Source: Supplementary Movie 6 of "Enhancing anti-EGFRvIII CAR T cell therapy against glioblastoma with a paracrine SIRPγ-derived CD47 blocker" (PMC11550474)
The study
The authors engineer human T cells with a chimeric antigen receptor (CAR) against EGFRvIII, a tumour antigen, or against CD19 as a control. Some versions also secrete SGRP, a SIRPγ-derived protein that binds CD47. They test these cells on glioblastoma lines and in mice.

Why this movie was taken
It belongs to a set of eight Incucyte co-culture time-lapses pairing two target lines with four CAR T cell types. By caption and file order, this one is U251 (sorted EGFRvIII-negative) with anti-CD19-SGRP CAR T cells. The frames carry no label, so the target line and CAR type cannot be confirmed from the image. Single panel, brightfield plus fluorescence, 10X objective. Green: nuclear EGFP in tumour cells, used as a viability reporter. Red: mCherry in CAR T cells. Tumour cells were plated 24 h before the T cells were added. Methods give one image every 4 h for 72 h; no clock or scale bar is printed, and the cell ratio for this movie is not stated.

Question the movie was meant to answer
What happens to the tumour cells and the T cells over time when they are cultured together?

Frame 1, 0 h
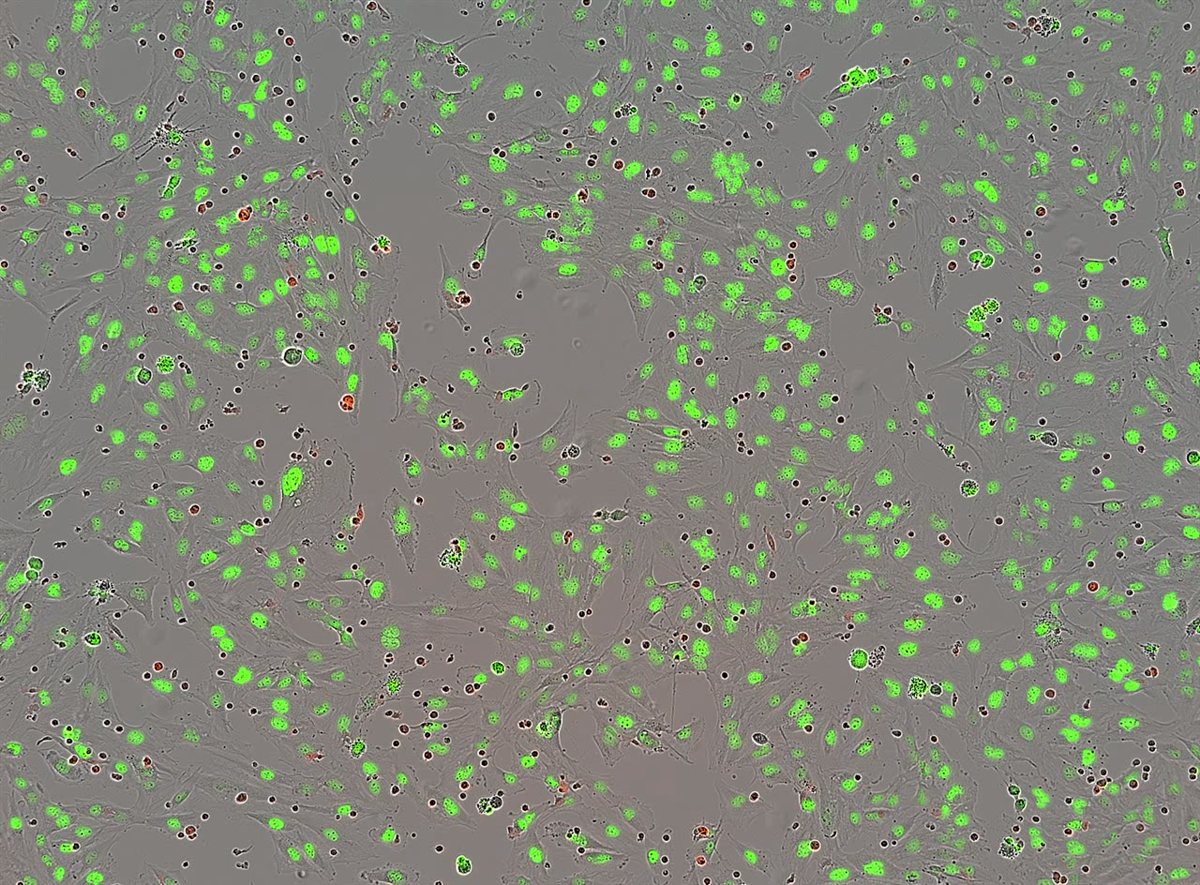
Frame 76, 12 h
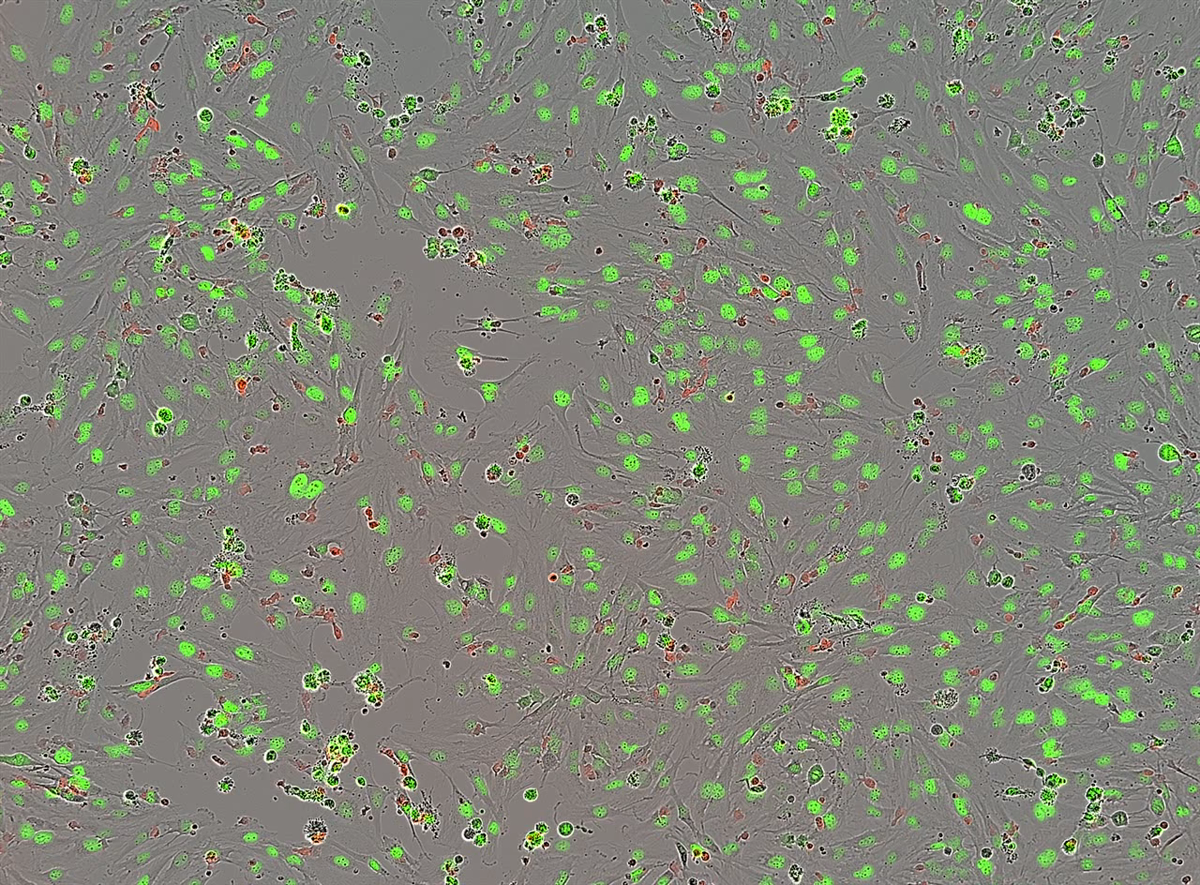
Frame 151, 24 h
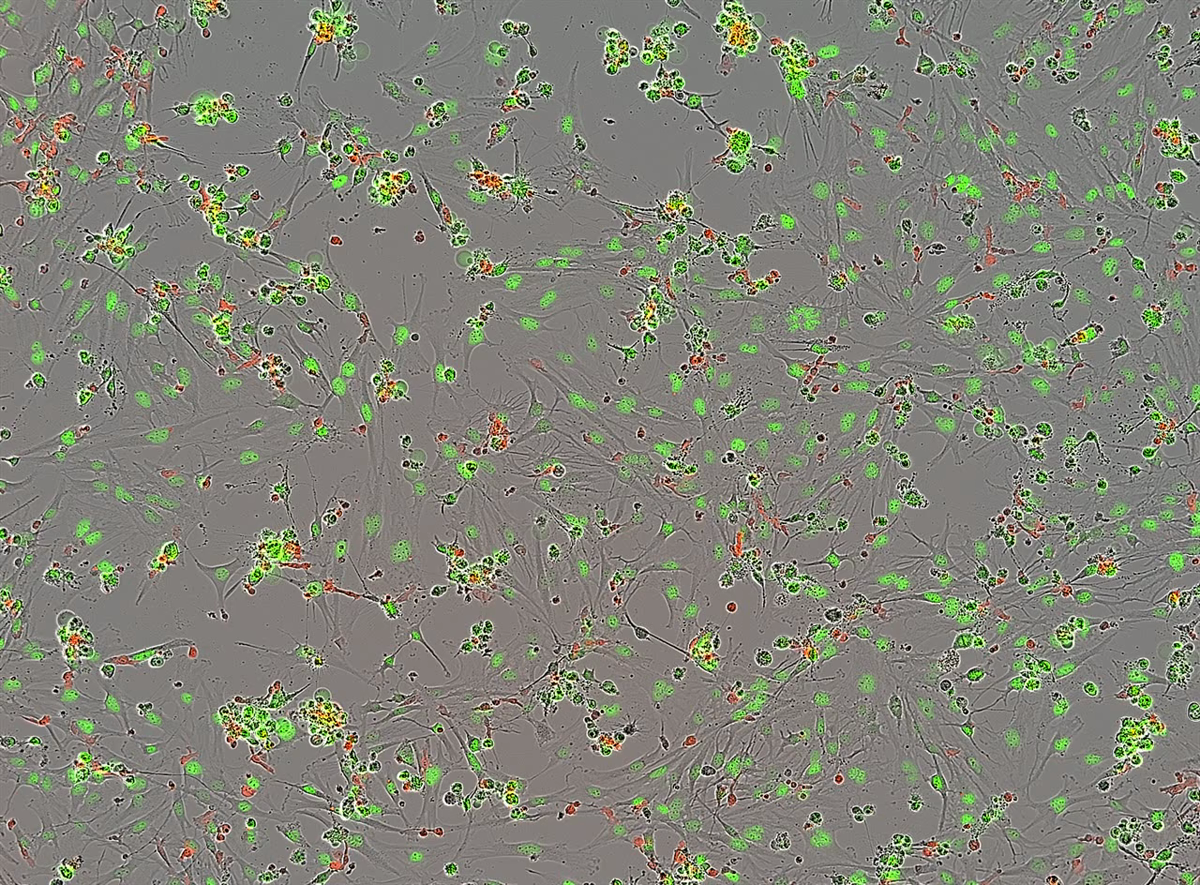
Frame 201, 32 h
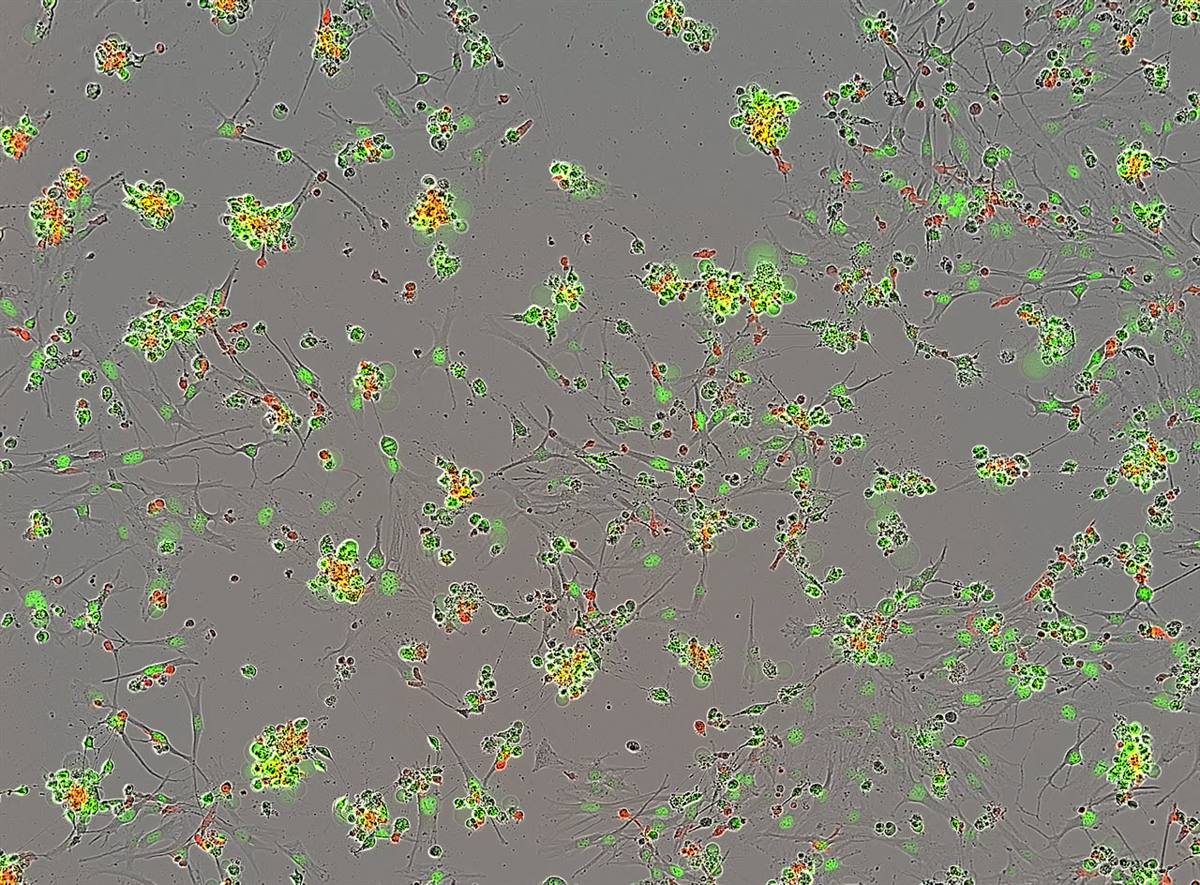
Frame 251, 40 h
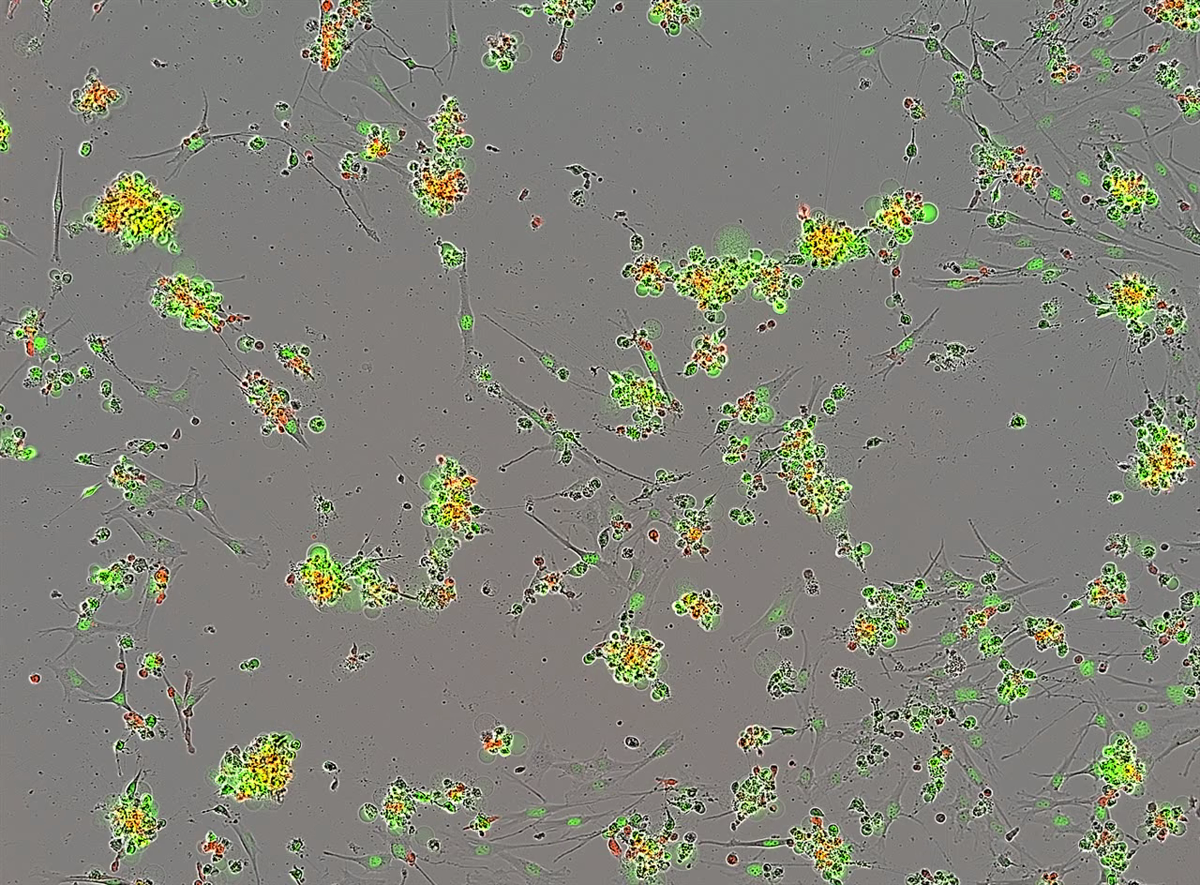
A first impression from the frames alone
Near-complete tumour collapse in a culture captioned as antigen-mismatched. Seen: an initially EGFP-positive attached layer becomes T cell-tumour aggregates with a few spindles by 72 h. Earlier comparison in the notes: four companion cultures captioned as mismatched grow dense instead, one with the same captioned T cells. Known: glioma cells are not expected to carry CD19. Inference: either the file or caption does not match the culture (two other files in the set are already known to show one recording), or a strong CAR-independent attack arose only here (donor alloreactivity, NKG2D-type recognition, a higher T-cell dose, or SGRP acting on these targets). The first is duller but likelier; the second would matter for the specificity of the therapy.

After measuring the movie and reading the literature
Control movie duplicates an antigen-matched killing movie
The tumour collapse in this supposed control movie is real in the pixels, but all 500 of its frames are identical to those of another supplementary movie captioned as an antigen-matched culture, and the paper's own graphs show no killing in the control, so this is most probably a wrong file.

First, what could not be tested. The frames carry no label and I have no plate map, so which caption belongs to this recording is inferred. Movies 1 and 7 were not opened.

Movie 6 is captioned as a specificity control: EGFRvIII-negative U251 with anti-CD19-SGRP CAR T cells, which have no CAR target there. The first reader saw the tumour layer collapse and suspected a wrong file or CAR-independent killing.

The collapse is real. Over 72 h in this one recording, separate green objects fell from 651 to 96 and cell-covered area from 81% to 32%, as red-green clumps formed. Total green area fell less, to 55% of its start, because clumps stay bright; 'near-complete' describes the attached layer only. The same measures find growth in 3 of 3 mismatched movies opened and collapse in 1 of 1 independent matched movie.

The decisive result is that 500 of 500 frames of Movie 6 are identical to Movie 4, captioned U251vIII with anti-EGFRvIII-SGRP CAR T cells. The other 14 of 15 pairs among six movies do not correlate above noise. One culture cannot be both things, so at least one caption is wrong.

The evidence favours Movie 4's caption. Fig. 2b shows no loss of U251 with anti-CD19-SGRP, nor do any of three cell ratios in Supplementary Fig. 2d. U251 is 0.1% CD19-positive, and these T cells barely degranulated on it: 6.2%, though more than the 2.6% of plain anti-CD19 cells. The course nearly overlays Movie 3. Starting nuclei are as large as in the two U251vIII movies and larger than in the two U251 movies, a weaker separation at a lower threshold and with one well each. Movies 2, 5 and 8 follow the shapes of their own published curves.

Some points fit less well. Fig. 2a's matched curve rises slightly to 12 h and ends near 40% of its start; this movie has already fallen to 0.90 at 12 h and ends at 0.55. One field and a different threshold may account for this, but I cannot say it is the plotted well, nor tell the two EGFRvIII CAR versions apart.

I put the wrong-file explanation, with Movie 4's caption correct, at 97%. Real antigen-independent killing is about 1%; alloreactivity, NKG2D-type recognition and SGRP toxicity were not testable.

The visible killing is ordinary and resembles published EGFRvIII CAR work on U251-EGFRvIII. The text cites Movies 5-8 for specificity, and no passage I read mentions the duplicate. The specificity conclusion stands on the plotted data; this file does not support it and should be replaced.

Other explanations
A. Movie 6's caption is right and Movie 4 is the wrong copy: a real CAR-independent attack. For: the caption; slightly raised degranulation of aCD19-SGRP cells (6.2%). Against: no loss of U251 at 3 of 3 ratios, no loss in Fig. 2b, growth with the same captioned T cells in Movie 2, nuclear size. About 0.01. 
B. Another U251vIII + EGFRvIII-CAR well, with CAR version or ratio differing from Movie 4's caption. It is not Movie 3, but the two CAR versions kill alike in Fig. 2a, so the image cannot separate them. About 0.02. 
C. Alloreactivity, NKG2D-type recognition, higher dose, SGRP toxicity: mechanisms for A only; donor and NKG2D blockade tests cannot be run here. Against dose: 5:1 did not reduce U251. Against direct SGRP toxicity: Movie 2 grows, though in the sister line U251vIII. Included in A's 0.01. 
D. Two genuinely separate wells: excluded, identical frames. 
E. Focus, bleaching or display scaling imitating loss: below 0.01; phase texture falls, red rises and clumps form together.

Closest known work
PMC11550474 (source, opened in passages): the same antigen-matched killing plotted for U251vIII; it differs from Movie 6's caption. Nearest outside paper opened: PMC9986233 (passages): Incucyte killing of U251-EGFRvIII by human EGFRvIII CAR T cells, described as EGFRvIII-dependent; same antigen-matched outcome, different CAR, PI readout over 24 h, no SGRP. PMC8286879 (not opened; search opening only): correction of a duplicated mouse image in another paper; unrelated data. Left as new: only the record-keeping fact that Movies 4 and 6 are one file content; no new biology.

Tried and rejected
Shifted view or another well of Movies 2, 3, 5 or 8: correlation at noise level. Artefactual loss: rejected using texture, object count and red together. Green area alone is a weak measure late, as clumps stay bright (55% left). Matching the movie to the exact Fig. 2a curve: only the direction matches, not the early rise or the final level. Nuclear size as line marker: kept as weak support. The first reader's claim that two other files share a recording did not hold for any pair other than 4 and 6 among the six examined; pairs involving Movies 1 or 7 are untested.

